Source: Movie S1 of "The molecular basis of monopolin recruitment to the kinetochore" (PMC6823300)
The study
The authors examine how the monopolin complex binds the kinetochore protein Dsn1 in budding yeast, and test by mutation what the conserved Dsn1 motifs (Box 1, 2 and 3) do in meiosis.

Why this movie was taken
It is a representative live recording of sporulating diploid cells with Dsn1 Box 2 residues changed (DSN1-L88A L92A L95A). CEN5-GFP (cyan) marks the centromere of only one of the two chromosome V homologs, so it follows one sister chromatid pair. Mtw1-tdTomato (red) labels kinetochores and is used to follow meiotic progress; the text says cells also carry Pds1-tdTomato, whose loss marks anaphase I onset. Two cells are labelled A and B. Maximum-intensity projection, contrast adjusted; frames probably 15 min apart. Imaging began after about 2 h in sporulation medium. Scale bar apparently 2 µm; printed clock starts at 0.

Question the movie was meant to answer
Where do the CEN5-GFP signals go relative to the kinetochores as each cell goes through meiosis?

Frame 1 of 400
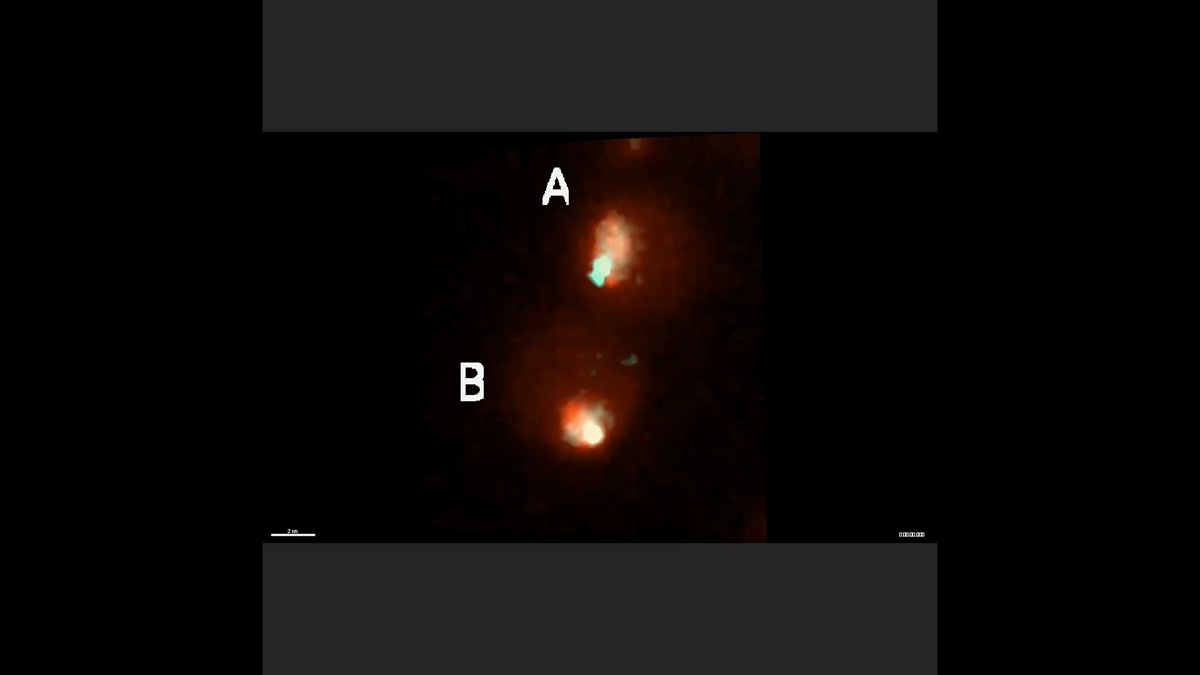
These are two diploid budding yeast cells entering meiosis, each with a kinetochore on every centromere linking it to a spindle microtubule. Dsn1, part of the same Mtw1 complex as the tagged Mtw1, is where monopolin docks. In normal meiosis I, monopolin clamps the two sister kinetochores so they act as one unit and travel to the same pole, while homologs part; sisters separate only in meiosis II. Shugoshin-protected cohesin around the centromere keeps them paired until then. Because CEN5-GFP marks only one homolog, the tagged sister centromeres should stay together at anaphase I. If altered Dsn1 binds monopolin poorly, sisters may attach to opposite poles, and their GFP signals may be pulled apart while cohesin still holds them, or split between the poles.

Neither cell has divided its kinetochores yet: each has a single mass of tdTomato signal, compact in B and more elongated in A, with no second pole-ward cluster. Nuclear Pds1-tdTomato probably adds to this signal, which would fit any stage from prophase I to metaphase I. CEN5-GFP forms one main focus per cell, at the edge of the mass in A and within it in B, so the sisters are unresolved; A's focus is slightly elongated, but a projection cannot show whether they have begun to part.

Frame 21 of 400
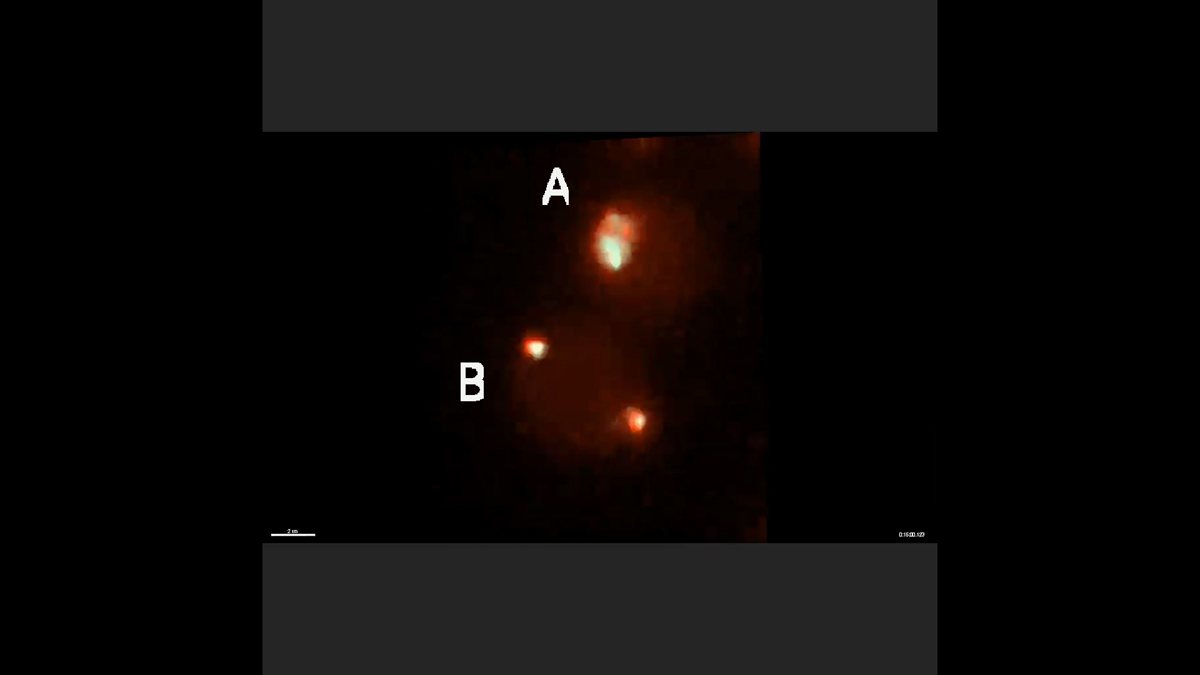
Cell B has passed from an undivided nucleus into anaphase I within one 15-min step, so it was probably already near metaphase I at the start. Its kinetochores now sit in two compact clusters nearly 6 µm apart, and the broad nuclear tdTomato signal is gone. This fits APC/C-driven destruction of Pds1, which frees separase to cleave cohesin on the chromosome arms while the spindle elongates.

CEN5-GFP forms a compact focus in each cluster, the second about three-quarters as bright as the first and too strong to be tdTomato overlap. The tagged sisters have therefore most likely gone to opposite poles, as expected when the altered Dsn1 lets monopolin fail to clamp them and they biorient in meiosis I; the movie's legend scores B this way. In cells that lose only the clamp, protected centromeric cohesin usually keeps split CEN5 foci within 2 µm (PMC6547162). A split of nearly 6 µm suggests that cohesin also gave way at this pair, or that its chromatin has stretched.

Cell A keeps one kinetochore mass, now slightly shorter, with its CEN5-GFP within it; it is still before anaphase I.

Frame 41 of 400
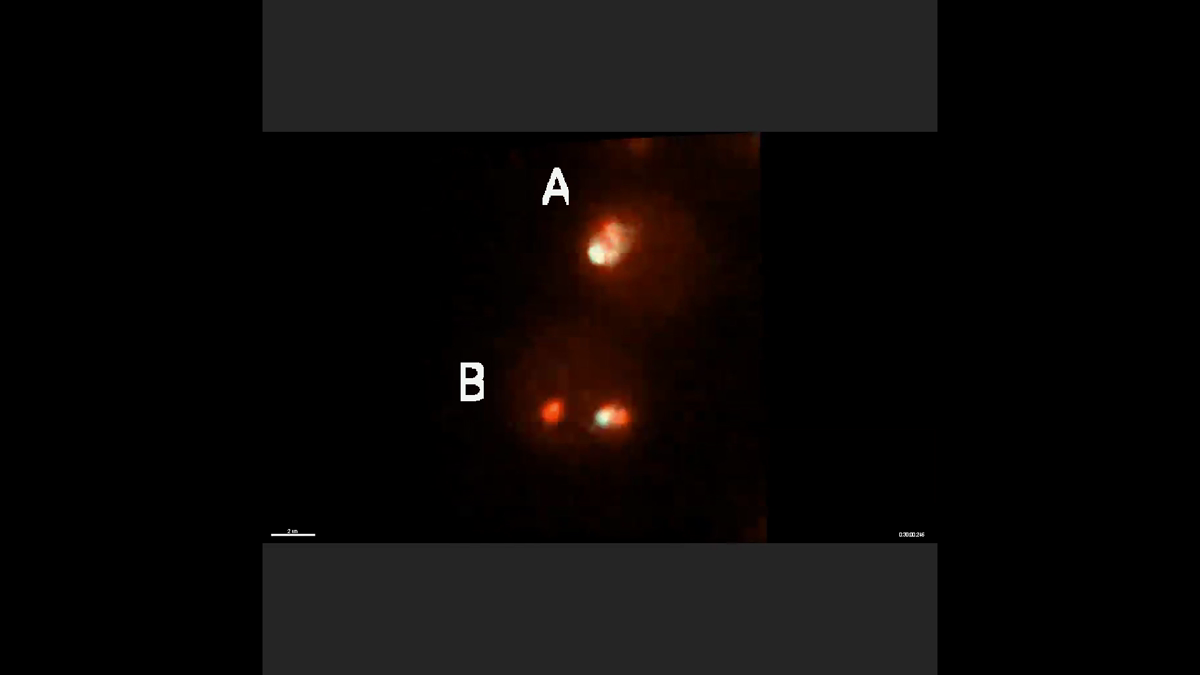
Cell B has probably left anaphase I. Its two kinetochore clusters have drawn back from nearly 6 µm to about 2.5 µm apart, as expected if the long anaphase spindle has broken down. In budding yeast the nucleus does not divide between the meiotic divisions, so both sets can recoil within one envelope; a spindle tilted in the projection would also look shorter.

CEN5-GFP is now clear in only one cluster, while the other shows Mtw1 with no more than a trace of signal. This does not undo the two foci seen at opposite poles 15 minutes ago. The second sister may be out of focus, or residual cohesin may have pulled the sisters back to one cluster when the spindle let go; the single focus is slightly larger than either earlier one, which would fit, but both are guesses. The GFP lies on the inner side of its cluster, which is stretched, perhaps as its kinetochores loosen or begin to reattach for meiosis II.

Cell A keeps a single tdTomato mass, reoriented, with CEN5-GFP at one end, so it remains before anaphase I.

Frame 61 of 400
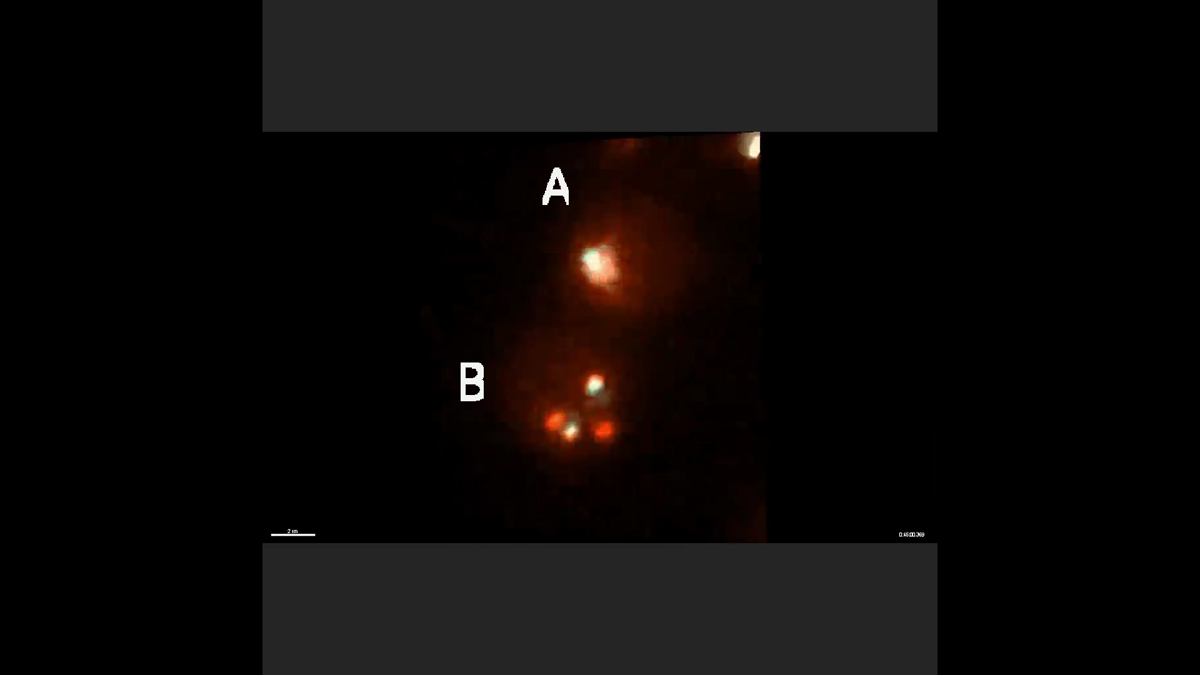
Cell B has begun the second division, about 30 min after it was first seen in anaphase I. Its two kinetochore clusters have become four, still all within about 2.6 µm, as expected when two short meiosis II spindles start to pull sister kinetochores apart. This normally follows a second wave of APC/C and separase activity that removes the cohesin protected by shugoshin at centromeres.

CEN5-GFP now marks two of the four clusters, just over 2 µm apart, while the other two show Mtw1 alone, so the tagged sisters are on separate chromosome sets. This agrees with their split at anaphase I, which would leave one tagged cluster on each meiosis II spindle. The four-cluster pattern adds no independent proof: sisters that had returned to one cluster by 15 minutes ago and parted again now would also leave two tagged clusters, and the projection does not show which clusters share a spindle.

Cell A still holds one kinetochore mass, with CEN5-GFP at its edge, so it remains before anaphase I and the two cells are not synchronous.

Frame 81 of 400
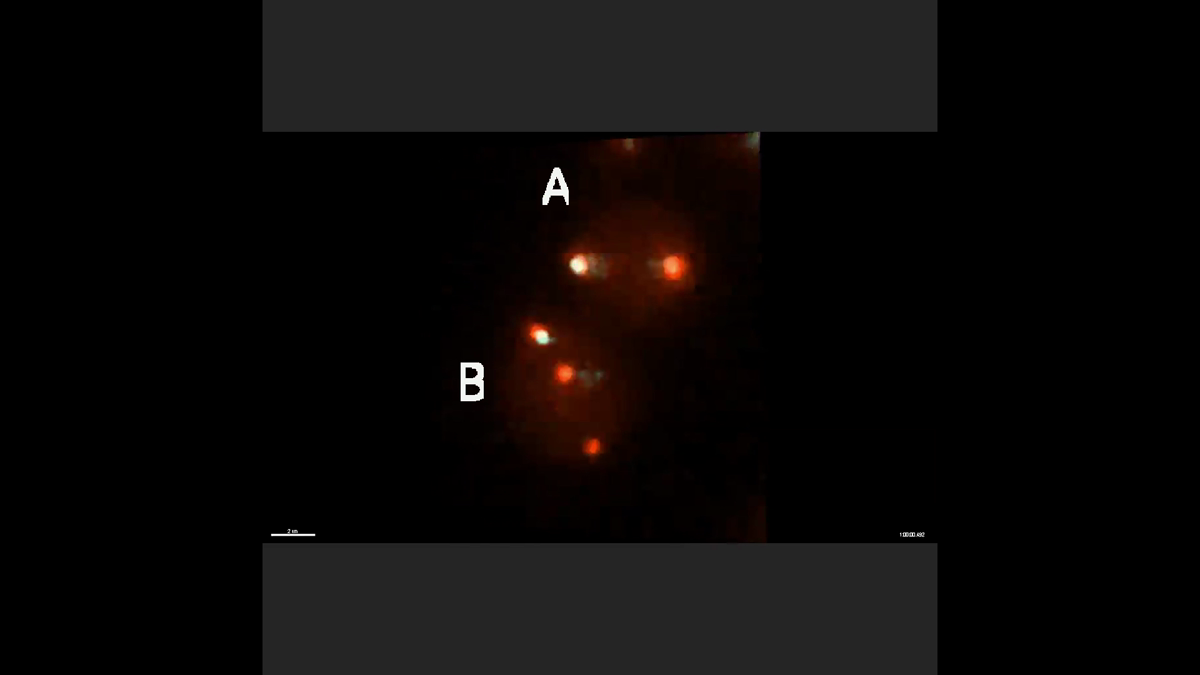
Cell A has now entered anaphase I, about 45 minutes after B. Its single kinetochore mass has become two compact clusters just over 4 µm apart, and the broad nuclear tdTomato is gone, consistent with Pds1 destruction and separase release. Strong CEN5-GFP sits at one pole only, so the tagged sisters most likely travelled together. This suggests monopolin still clamped this pair despite the Dsn1 change, though one cell cannot show how often it fails. The faint haze on the inner side of both clusters is probably unbound GFP in the nuclear lobes rather than a second centromere.

Cell B's kinetochores have spread from a little over 2 µm to over 5 µm across, as expected when meiosis II spindles elongate. Only three clusters are resolved, and one carries bright CEN5-GFP. The fourth cluster and the second tagged sister are probably superimposed on others or out of the imaged depth; sisters seen apart 15 minutes ago are unlikely to have rejoined.

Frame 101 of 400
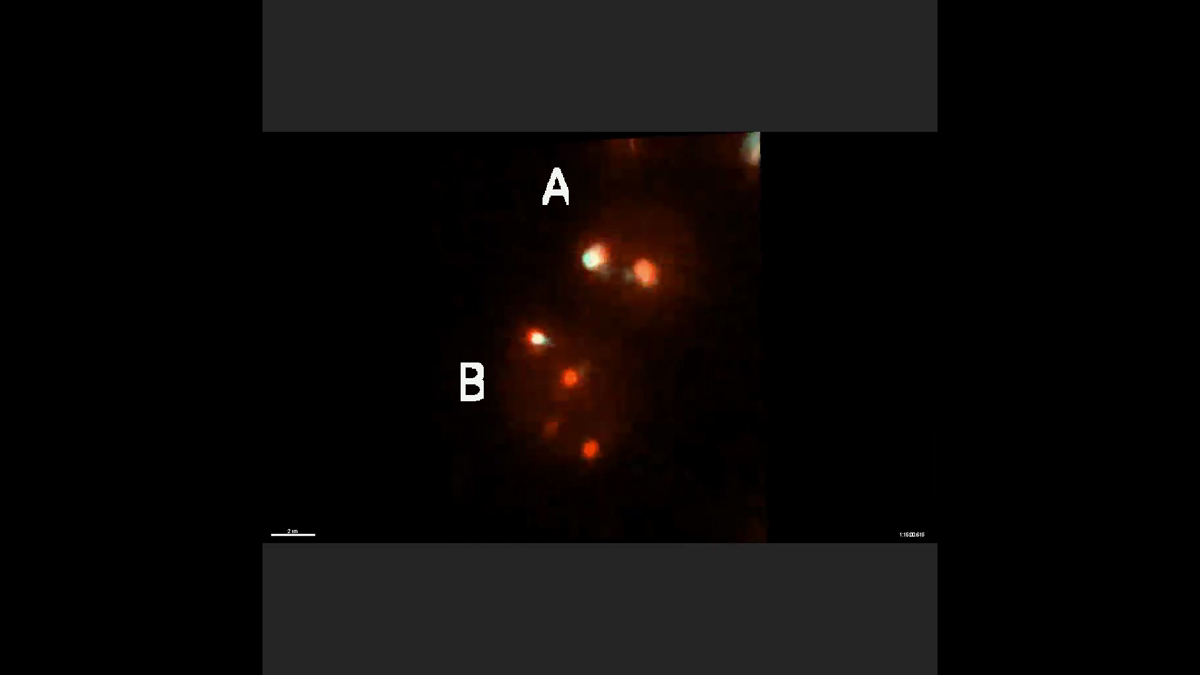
Cell A is leaving anaphase I, repeating what B did half an hour or more earlier. Its two kinetochore clusters have drawn back from just over 4 µm to about 2.5 µm apart, as expected when the anaphase spindle disassembles and both sets recoil inside the still undivided nucleus, though tilt could account for some of the shortening. CEN5-GFP remains at one cluster only, now at its edge, while the other shows Mtw1 with faint haze beside it. A second time point with the same arrangement strengthens the reading that A's tagged sisters segregated together in meiosis I.

Cell B's fourth kinetochore cluster has reappeared, dim and about 2 µm from its nearest neighbour, so it was probably deep or out of focus 15 minutes ago. The outer clusters are still over 5 µm apart, suggesting meiosis II elongation is nearly over. Only one cluster carries clear CEN5-GFP. The second tagged sister may lie with the dim cluster, too faint to see; its absence from this projection does not undo the separation already seen.

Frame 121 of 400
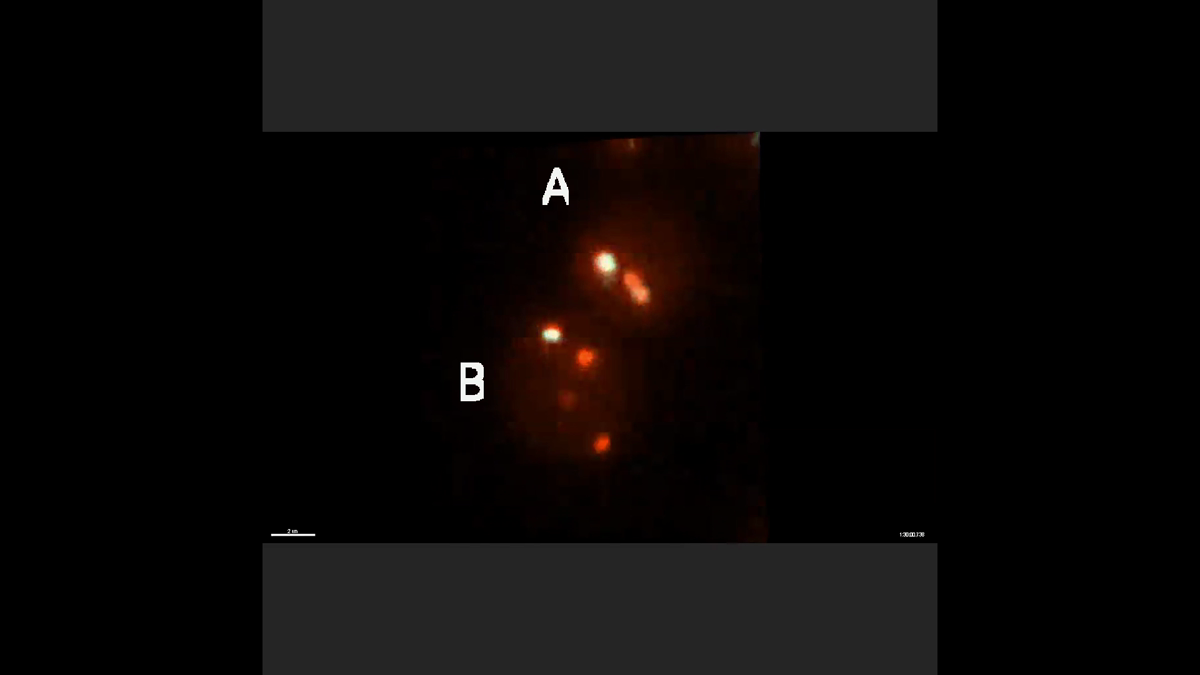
Cell A is probably re-forming spindles for meiosis II. Its two kinetochore sets have drawn closer, from about 2.4 to 1.8 µm apart, and the set without CEN5-GFP has stretched into two touching lobes about 0.8 µm apart. Sister kinetochores attaching to opposite poles would produce this, with centromeric cohesin, normally guarded by shugoshin, still resisting the pull; very early anaphase II or a loosened cluster seen from the side would look similar. B showed a stretched cluster at the matching stage, 15 minutes before its four clusters. A's tagged set remains compact with one GFP focus, so its sisters have not visibly parted, further supporting joint segregation in meiosis I.

Cell B has stopped elongating: its outermost clusters remain just over 5 µm apart and the inner ones have only shifted, consistent with completed anaphase II. A second CEN5-GFP focus is missing for a third time point. The dim cluster could hide it, but overlap of both sisters at the one tagged cluster cannot be excluded.

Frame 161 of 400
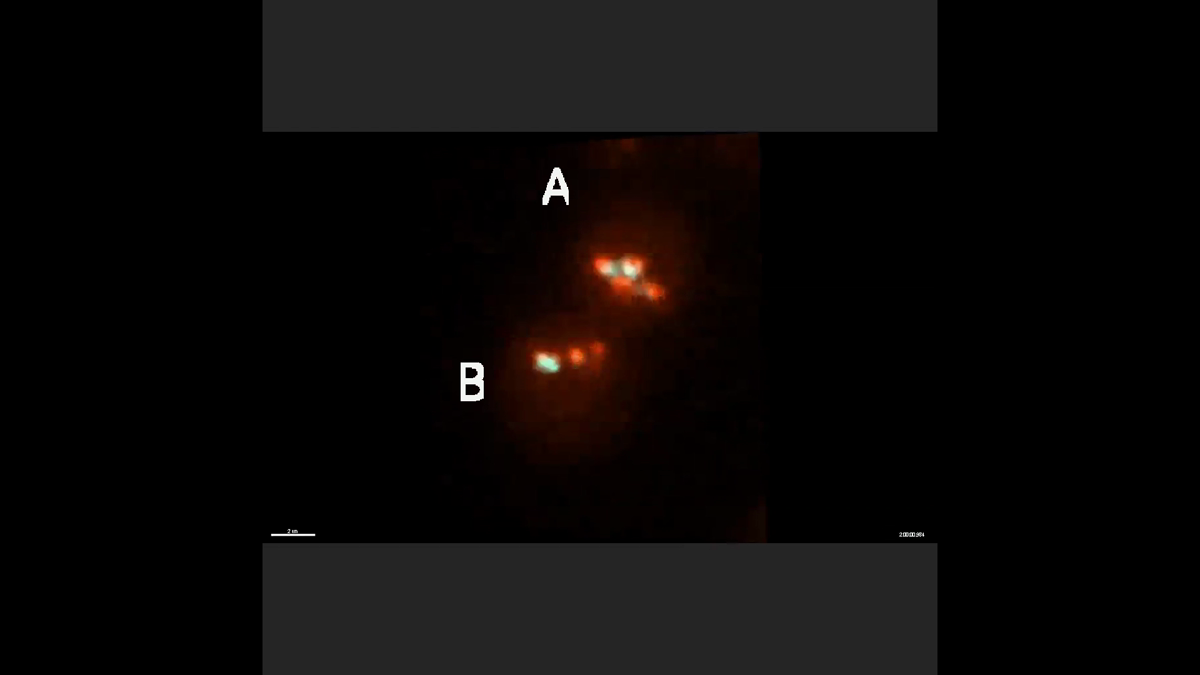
Cell A has begun anaphase II. Its tagged kinetochore set first broadened, then became two Mtw1 clusters, each with a CEN5-GFP focus, about 1 µm apart; the untagged set's lobes also moved apart, to about 1.5 µm. This is what short meiosis II spindles pulling on bioriented sisters would produce as separase removes the remaining centromeric cohesin. Because both foci come from one followed set, A offers the best evidence yet that these sisters stayed together in meiosis I and parted in meiosis II. Monopolin probably still clamped this pair, although the spindles are not visible.

Cell B's second tagged sister was hidden rather than lost: midway through the interval, weak GFP appeared at the dim cluster, about 3 µm from the bright one, easing my doubt about separation. B's kinetochores then gathered to one side, from over 5 to about 2.5 µm across, with three clusters resolved and an elongated GFP focus on one. Spindle breakdown and nuclear repositioning during spore formation probably explain this, though cell rotation or overlap may contribute.

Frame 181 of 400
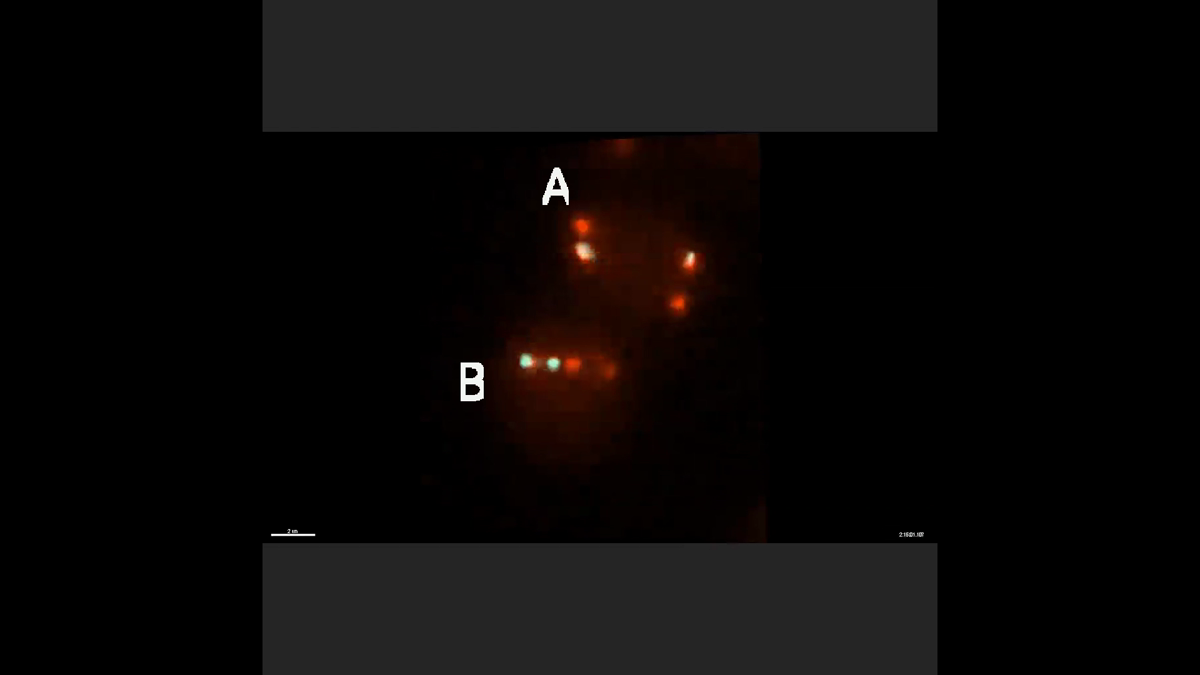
Cell A has carried anaphase II to near full length within one 15-minute step. The tagged Mtw1 clusters have moved from about 1 to nearly 5 µm apart, and the untagged ones to more than 5 µm, as expected when two meiosis II spindles elongate once centromeric cohesin is cut. Each side of the cell now holds one tagged and one untagged cluster, so the tagged sisters have gone to opposite poles, probably of a single spindle. With their joint travel in meiosis I, this completes a normal sequence for this pair, so the altered Dsn1 probably still allowed monopolin to clamp it.

Cell B's kinetochores have spread again into a row of four, nearly 4 µm long, as nuclei probably reposition during spore packaging. CEN5-GFP marks two neighbouring clusters just over 1 µm apart, so the earlier elongated focus was probably both sisters overlapping. B's sisters are thus clearly on separate chromosome sets, in keeping with their split at anaphase I, though their adjacency now adds nothing about which division separated them.

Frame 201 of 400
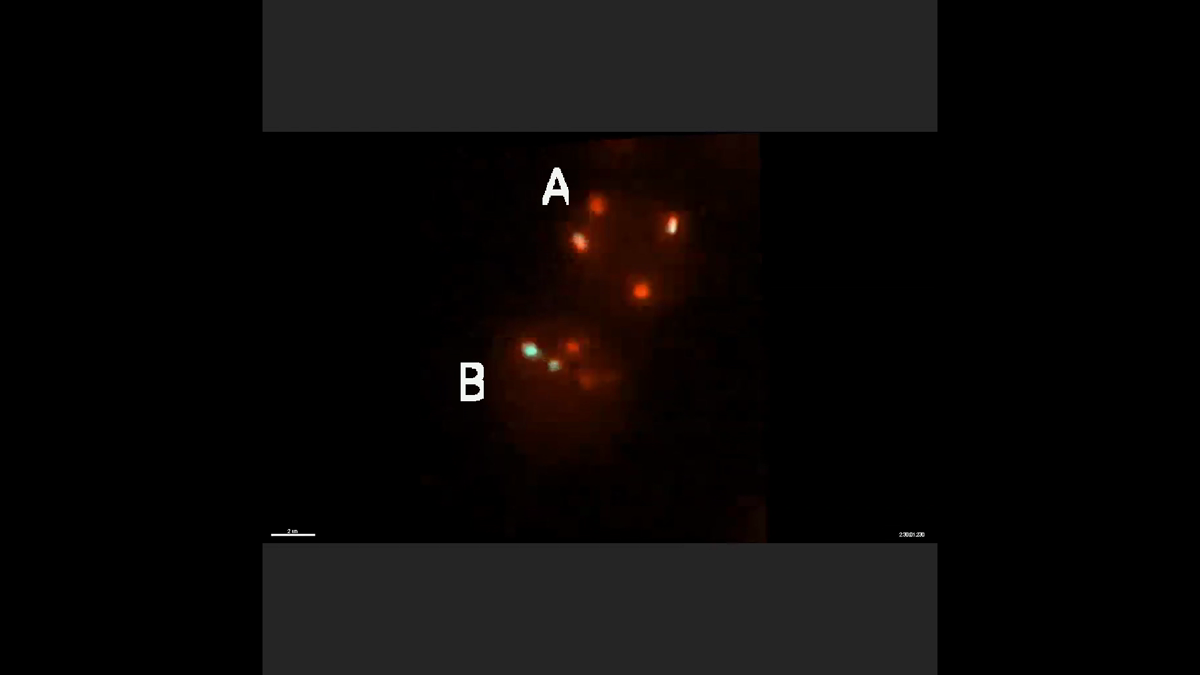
Cell A has probably finished anaphase II and is starting to settle four separate chromosome sets. Its tagged sisters have stopped moving apart, drawing back from nearly 5 to just over 4 µm, and the untagged clusters from over 5 to about 4.4 µm. Neighbouring clusters have meanwhile spread, from about 1.2 to 1.9 µm on one side and 2 to 3.3 µm on the other. Disassembly of the meiosis II spindles and rounding of the nuclear lobes toward four spores would explain both changes, though cell rotation in the projection could contribute. CEN5-GFP stays with the same two clusters, so the sisters' separation is stable.

Cell B's row has folded into a staggered group under 3 µm long, but its tagged sisters remain about 1.3 µm apart on neighbouring clusters. This is probably nuclear repositioning or rotation, not new segregation. One sister's GFP and the farthest Mtw1 cluster have dimmed, perhaps through focal depth.

